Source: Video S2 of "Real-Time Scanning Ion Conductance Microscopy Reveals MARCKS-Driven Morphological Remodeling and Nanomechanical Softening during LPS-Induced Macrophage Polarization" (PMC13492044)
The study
The authors use SICM, a label-free method in which a glass nanopipette scans the cell without contact or near contact, to measure the 3D shape and mechanics of immortalized mouse bone marrow-derived macrophages (iBMDMs), and test how lipopolysaccharide (LPS), a bacterial activator of macrophages, affects them.

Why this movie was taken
It follows a single live iBMDM under LPS; a companion movie shows an untreated cell. Both panels show the same cell. Left, Topography: colour is height z, 0 (teal) to 10 µm (yellow). Right, Elasticity: colour is Young's modulus E, 1 Pa (black) to 5000 Pa (red), with unevenly spaced values on the scale. Colours are computed maps, not fluorescence. Scale bars 5 µm. Cells were scanned repeatedly for about 2 h at room temperature; a typical scan takes about 9 min. No clock is printed, and it is unclear whether the first frame precedes LPS addition.

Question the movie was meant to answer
Do the shape, height and elasticity of a single macrophage change over time under LPS, and if so, how?

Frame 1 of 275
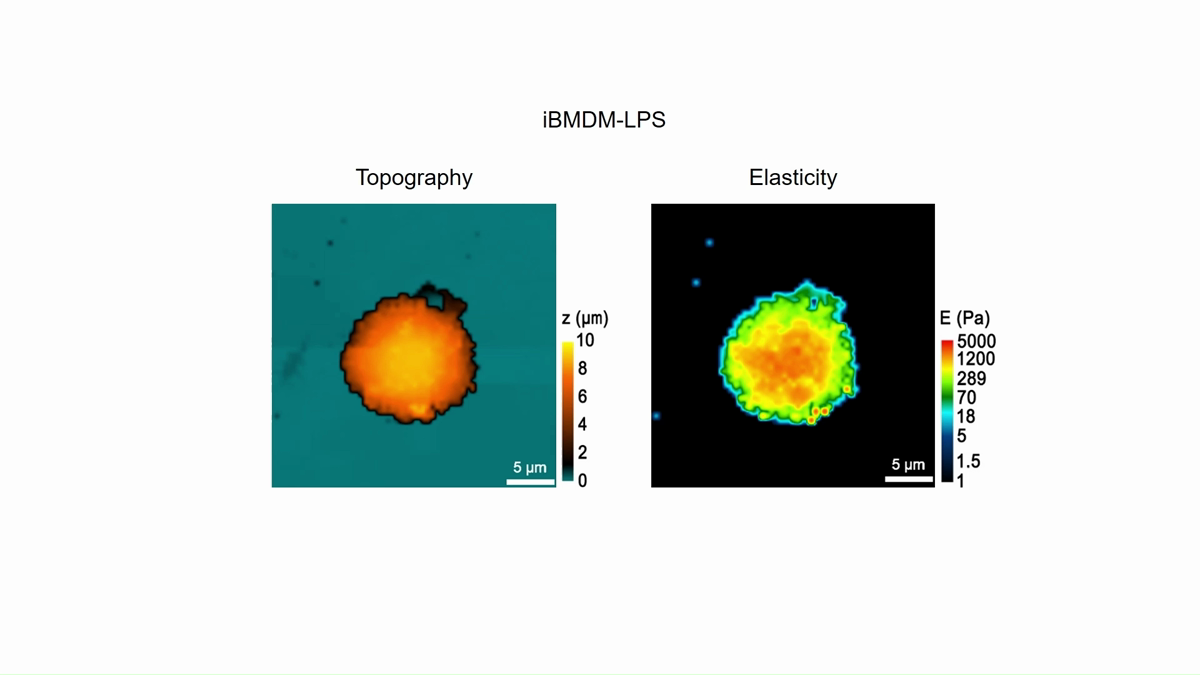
This macrophage is a roaming innate immune cell whose shape and stiffness depend on the actin cortex under its membrane, myosin tension, adhesions to the substrate, and the bulk of nucleus and cytoplasm. Actin polymerising at the margin pushes out ruffles and lamellipodia, while cortical contraction rounds the cell up. LPS is sensed through TLR4, and in other macrophage studies the signalling that follows switches on inflammatory genes and remodels actin and adhesion, often causing spreading. The experiment asks whether one cell's form and mechanics shift under this stimulus over about two hours.

At this point the cell is compact and barely spread: a dome about 14 µm across and 8–9 µm high, with steep flanks and little thin skirt. The only clear extension is a low flap, about 1–2 µm high, enclosing a small gap on one side, probably a ruffle or young lamellipodium. The centre is stiffest, around 1 kPa or more, falling to a few hundred pascals outward and tens at the rim. The nucleus and a tense cortex could explain the stiff centre, though local height and slope also affect the modulus, especially at the edge. A few isolated stiff spots at the margin may be adhesions or measurement errors. Whether LPS has acted yet is unknown, so this is simply the starting reference.

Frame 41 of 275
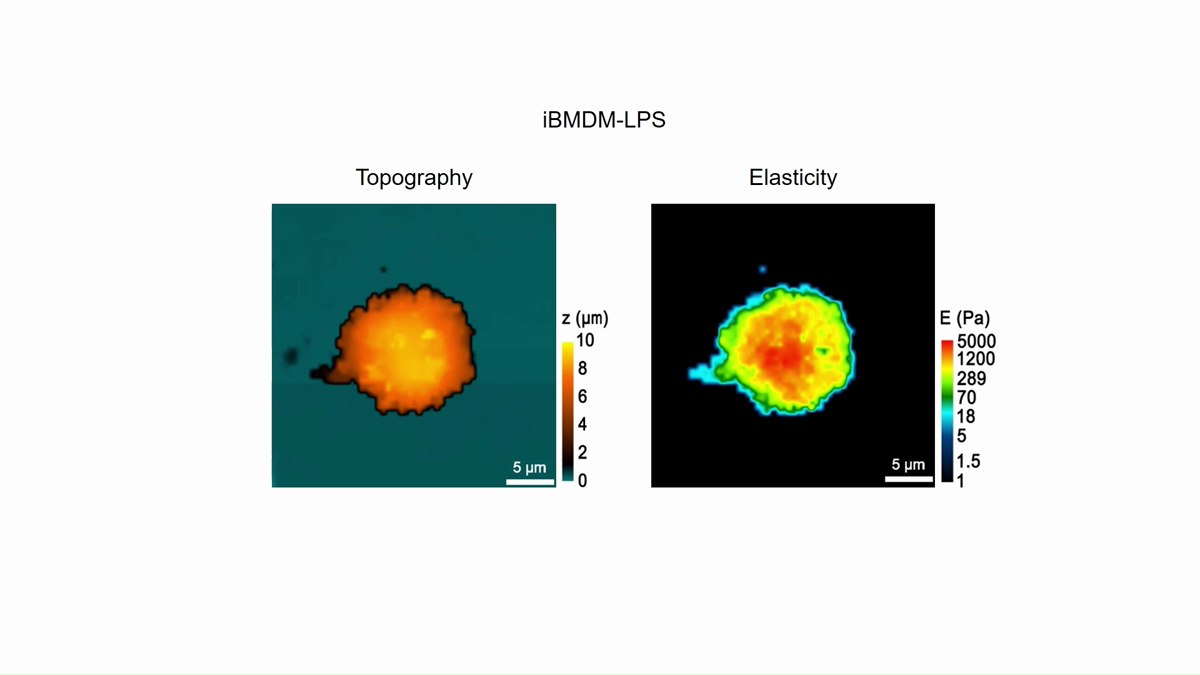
The macrophage is probing its surroundings with short-lived protrusions rather than spreading. Over what is probably two further scans (roughly 18 min), the original flap gave way to a narrow strip and, on the opposite side, a stubby process about 5 µm long and 3–4 µm high. Both then disappeared, and a low, soft process a few micrometres long now extends from another flank. Local actin assembly followed by retraction would explain this turnover, though slow scanning can give moving protrusions blocky outlines.

The body keeps almost the same footprint and an 8–9 µm dome, so no lasting spreading is evident. Its interior became patchy, with a raised, softer spot on the dorsal surface, perhaps a ruffle or bleb. It now has an off-centre core of several kilopascals, stiffer than at the start. Cortical actomyosin tension may be rising, but three scans cannot separate a trend from fluctuation or an LPS effect. The isolated stiff marginal spots have gone, which argues against long-lived adhesions.

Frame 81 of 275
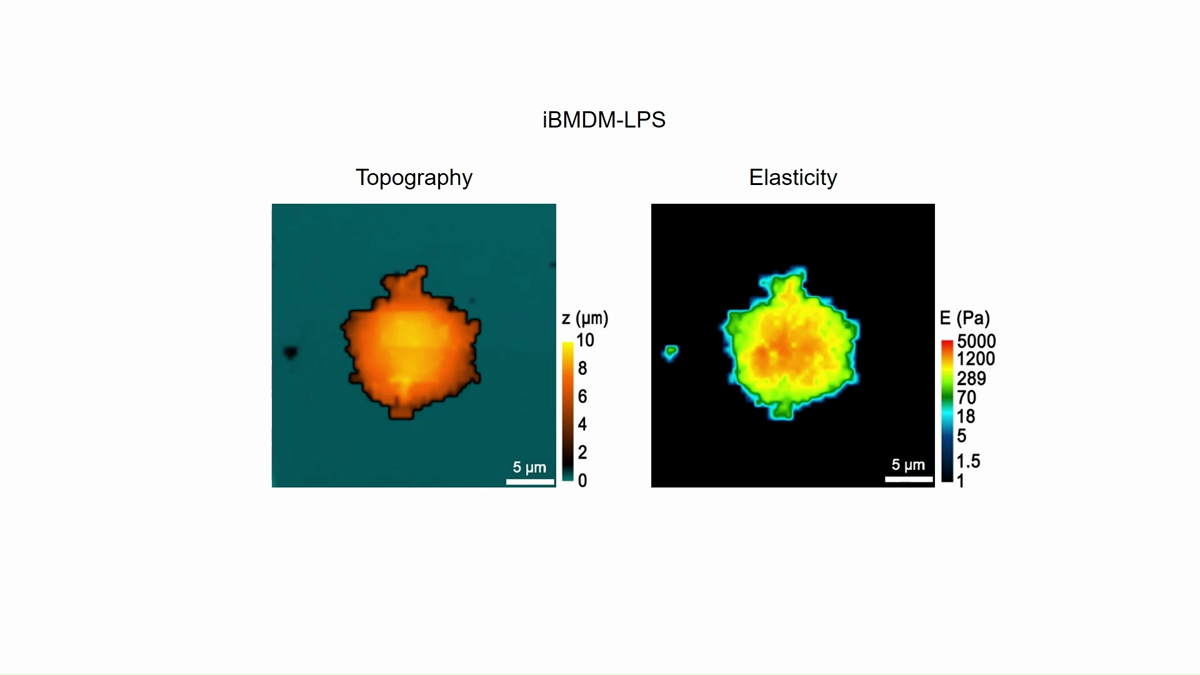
The macrophage keeps renewing its protrusions around a stationary body, so it is still exploring without committing to a front. The soft side process was withdrawn. A low flap and a process 4–5 µm high on the opposite flank then appeared and were lost in turn. The cell now carries a new lobe about 3–4 µm long, with a short stub on the opposite side. The lobe stands about 5–6 µm high and reads mostly about 100 Pa, rising to several hundred near its base, so it is thicker and stiffer than the earlier soft process. It is probably a ruffle or pseudopod filled with cytoplasm and actin, although its greater height could itself raise the reading.

The body remains about 14 µm wide and 8–9 µm high, with no net spreading. The core has softened from about 2 kPa, with patches of 3–4 kPa, to about 1.1 kPa, slightly below its starting value of about 1.4 kPa; the intervening scan read lower still, but its speckle may partly be measurement noise. This weakens my earlier suggestion of rising cortical tension. Fluctuating actomyosin tension or the start of a softening would both fit, and no LPS effect can be isolated yet.

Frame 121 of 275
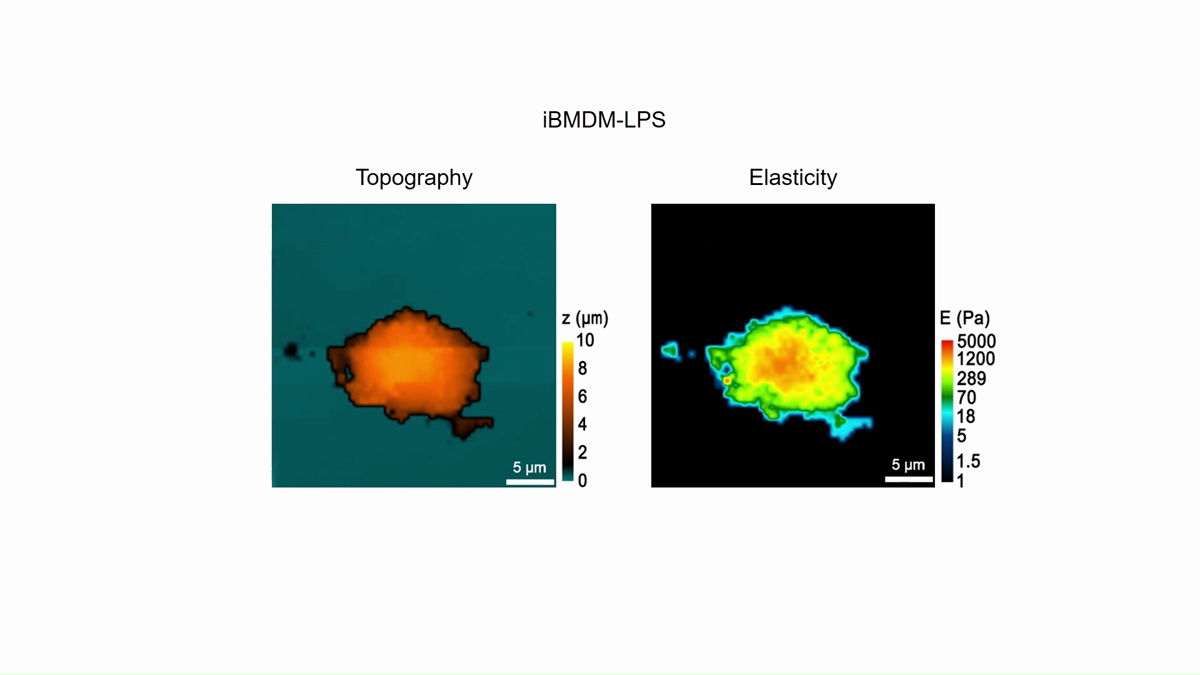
The macrophage is now changing the shape of its whole body as well as its protrusions. It first pulled in both earlier lobes and rounded up, with a patch on one flank rising to about 10 µm. That patch read mostly soft and uneven, like a ruffle or bleb, although movement during the scan could also corrupt the measurement. The cell then lost this bulge and became lower and more elongated, about 17 by 12 µm and about 8 µm high, and its body shifted about 2 µm relative to a stationary speck of debris, its first clear displacement.

Low margins now extend at roughly opposite ends: a flap enclosing a small gap, and a thin process about 2 µm high reading only about 5–70 Pa. Actin-driven extension with new adhesion, combined with cortical relaxation, probably flattened the dome. The footprint did not grow, so this is redistribution rather than spreading. The core reads about 1 kPa, close to its value before the bulge but below the starting 1.4 kPa, and the area stiffer than 1 kPa is under half of what it was at the start. The cell therefore seems somewhat softer as well as lower. It could be early LPS-induced remodelling, but one such scan cannot show that.

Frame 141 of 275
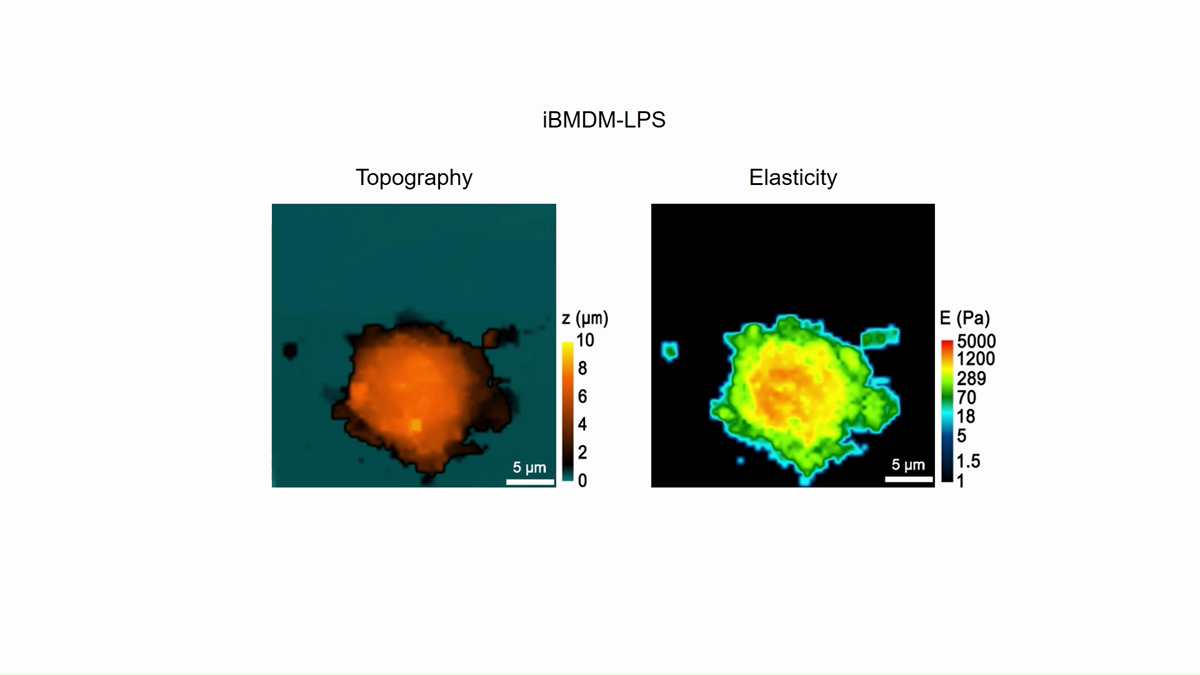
The macrophage is now spreading: it puts out low margins around most of its periphery instead of one or two isolated probes. Within one further scan, its footprint grows by about a third, from about 140 to 190 µm², and its outline with lobes widens to about 19 by 17 µm, while the dome settles from about 8 to 7 µm. The earlier flap and thin process are gone. A skirt mostly 1–3 µm high, with several lobes, now surrounds the body and reads tens to a few hundred pascals, stiffer than the previous thin process. Actin-filled lamellipodia gaining substrate adhesions would explain this, although stiffness from the underlying substrate can raise readings over thin regions.

The core still reads about 1 kPa and its moderately stiff zone, above about 500 Pa, covers a larger area, so this step of flattening did not soften the centre further. The dome also shifts nearly 3 µm in the same direction as in the previous scan, so the cell is crawling a few micrometres as it spreads. Unlike the previous redistribution, this is real footprint growth. It fits an LPS response, but spontaneous spreading remains possible until it persists and is compared with the untreated cell.

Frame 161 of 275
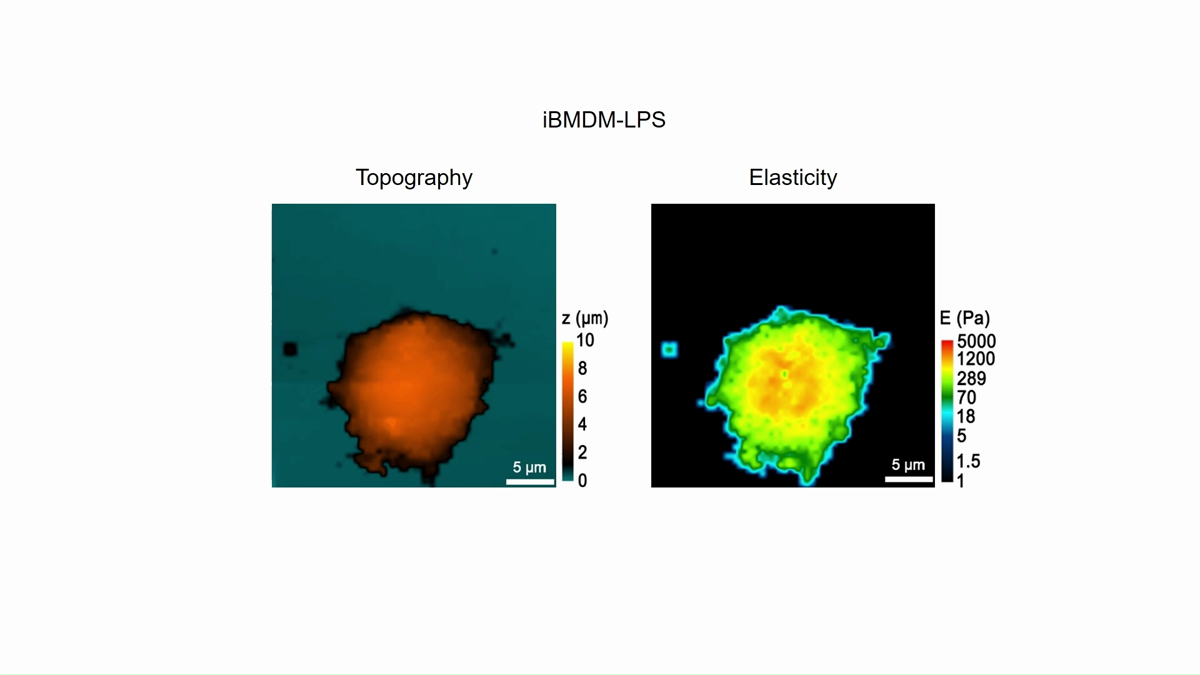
The macrophage is consolidating its spread shape: its thick body has moved out into ground that low margins had only just claimed. Over roughly one more scan, the footprint stays near 18–19 µm across, but the ragged skirt narrows. A side lobe is lost or absorbed, and the separate-looking flap is now a short pointed tip continuous with the body. The body forms a broad, gently sloping dome about 6–7 µm high. Adhesions probably stabilised parts of the early lamellipodia, letting cytoplasm and cortex follow while unsupported parts retracted. Small lobes around a gap at one edge suggest that ruffling continues there.

The core still reads around 1 kPa, with slightly fewer of its stiffest patches, and hundreds of pascals now extend closer to the rim, as expected where the cell has thickened. A tiny soft spot in the centre may be noise. Because the spreading has persisted, a passing protrusion burst is less likely, but LPS is still not proven as its cause.

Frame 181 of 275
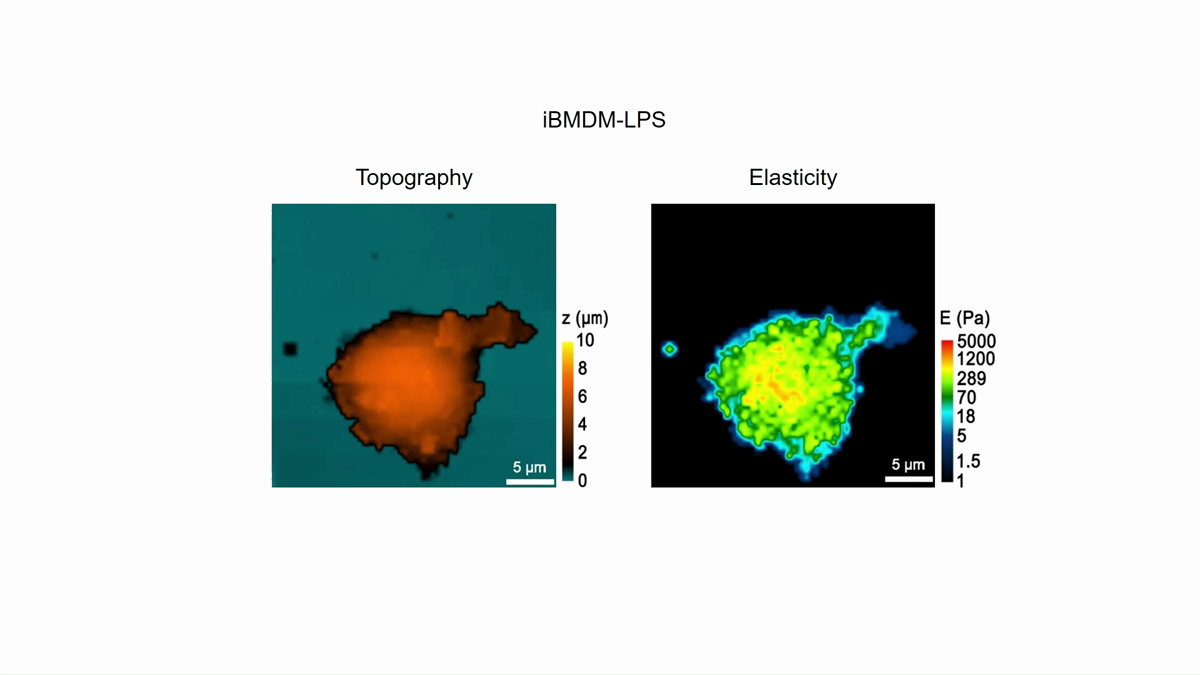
The macrophage is now concentrating its outgrowth in one direction. Over roughly one more scan, the corner that carried a small tip extends a process about 6 µm long, 3–4 µm wide and about 3–4 µm high, with a raised ridge where it joins the body. Elsewhere the margin retracts: the small lobes around the gap are gone and the body narrows to about 16–17 µm, still about 6–7 µm high. Local actin assembly, with cytoplasm flowing in from the body, probably drives the process. Its base reads tens to about 100 Pa but its tip only a few pascals, so the end may have little cortical actin or weak anchorage, or may have moved during the scan.

The body also reads softer and patchier, mostly a few hundred pascals with only scattered spots near 1 kPa. Lower actomyosin tension could explain this, although the speckle suggests measurement noise too. The consolidation I described was therefore only partial; whether this is polarisation or another brief probe remains open.

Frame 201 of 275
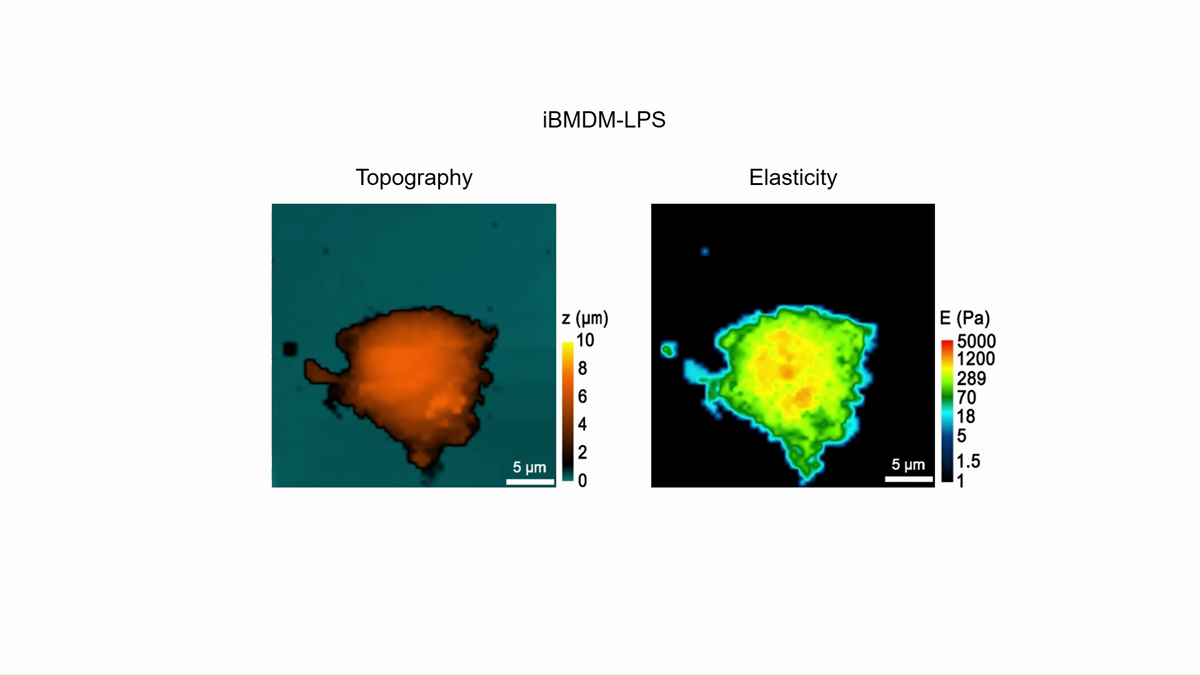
The macrophage has abandoned its long process and is probing elsewhere from a body that stays spread, so that process was another brief probe rather than the start of lasting polarisation. Over one more scan it is withdrawn or absorbed, leaving only a pointed corner. A new process about 4 µm long and 2–3 µm high extends from the opposite flank, reading about 20 Pa at its end. The existing tip at a third corner has thickened to about 3–4 µm and stiffened from tens to about 100 Pa, as if cytoplasm and actin had filled it. Fairly straight edges between corners suggest cortical tension between anchored points. Raised patches above the thickened tip may be dorsal ruffles.

The body remains about 16–17 µm across and 6–7 µm high. Its centre is smoother again and partly recovers, from about 0.4 to 0.6 kPa, with patches near 1 kPa. The deepest softening was therefore reversible or partly noise, but the core stays below the 0.9 kPa it read when the cell had just spread and at less than half its starting stiffness. Lower cortical tension or a softer interior could now accompany the flatter shape.

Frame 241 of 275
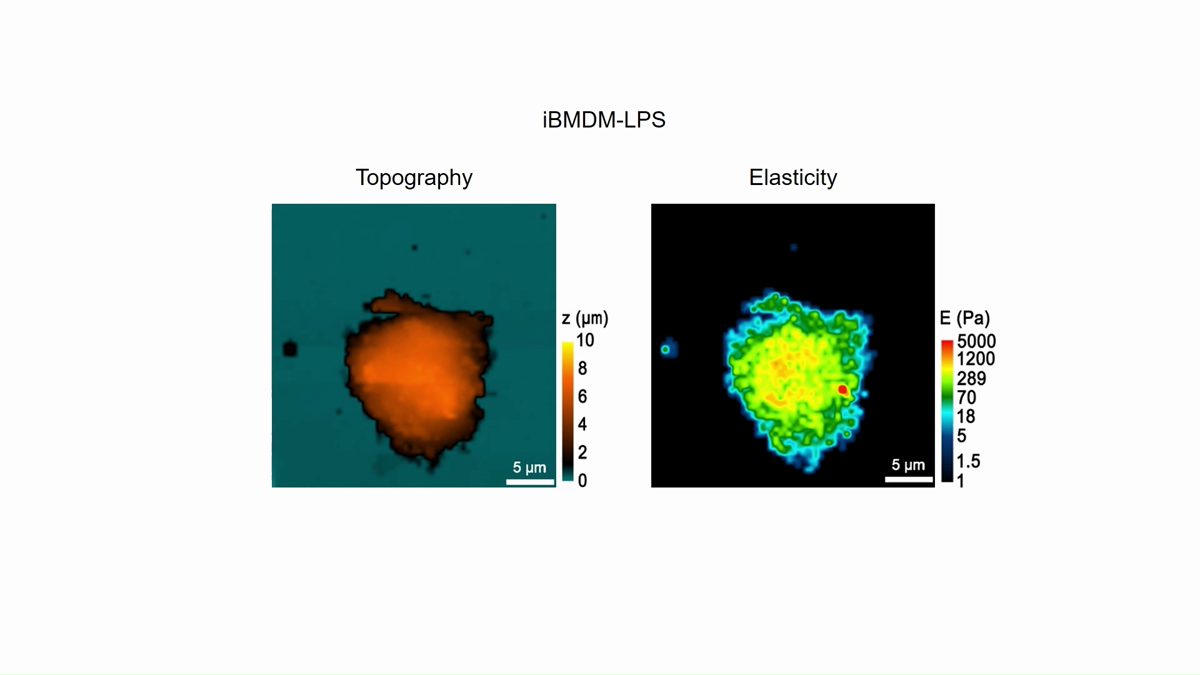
The macrophage is pulling in its corners and opening a new ruffling margin on a flank that was smooth, so it loses a little footprint while its exploration continues. Over two scans, the soft side process was lost first and a short stub appeared on the smooth flank. That stub has given way to a flap about 6 µm long and 2–3 µm high, enclosing a narrow gap and reading tens to about 100 Pa. The thickened tip has withdrawn to a low remnant reading only about 10–20 Pa. Weakening adhesions with cortical contraction would explain the retraction, and new actin assembly the flap.

The body is now about 15–16 µm across and about 7 µm high. The footprint, near 185–190 µm², has come down from its peak of about 210 but is still about a quarter larger than at the start, so both flattening and most of the spread have lasted. The core first recovered to about 0.8 kPa, then became patchier at about 0.5 kPa, with a softer rim; the speckle and a lone spot of several kilopascals suggest some measurement noise. Even so, each recovery now peaks lower than the early readings of 1.4–2 kPa. The macrophage is softening with fluctuations, which reduced actomyosin tension could explain, though this cell alone cannot tie it to LPS.

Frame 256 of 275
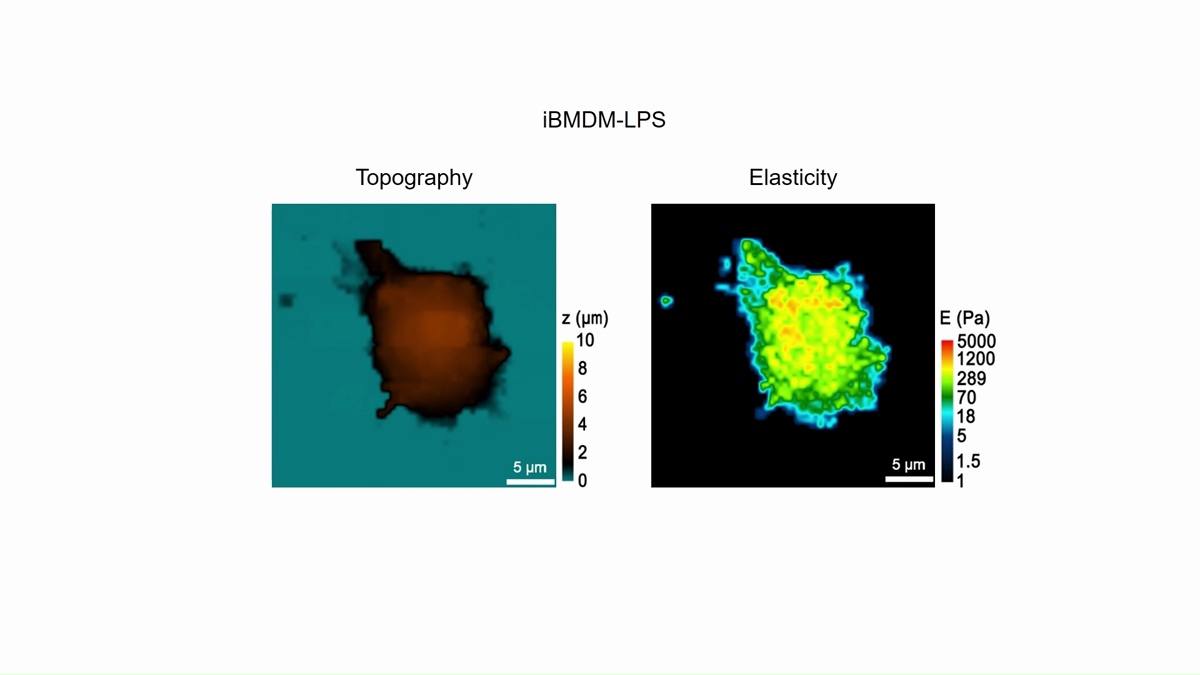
The macrophage shifts its body away from a flap that stays put, so the flap becomes a tapered process. Over one more scan, the debris speck shifts in the frame along with the cell, so most of the apparent displacement is reframing. Measured from that speck, the process ends within about 1–2 µm of the old flap's end, while the body's centre moves nearly 2 µm away. The neighbouring flank draws in by about 2–3 µm and the opposite side advances by about 2 µm, with a short new tip. The flap probably gained adhesions and became a trailing anchor while the body contracted behind and protruded in front. The faint, soft fringes beside it could be retraction fibres or fine protrusions.

The dome reads only about 4–5 µm, but the debris speck also reads less than half its previous height. The sudden fall in height is therefore probably largely a change in the height measurement and not evidence that the cell collapsed or lost volume. Allowing for this, the cell still covers roughly 190–200 µm², so it remains spread, though more angular. The core reads about 0.4 kPa, with stiffer patches toward the process, and the lone stiff spot has gone, supporting measurement noise there. The core remains well below its starting stiffness.

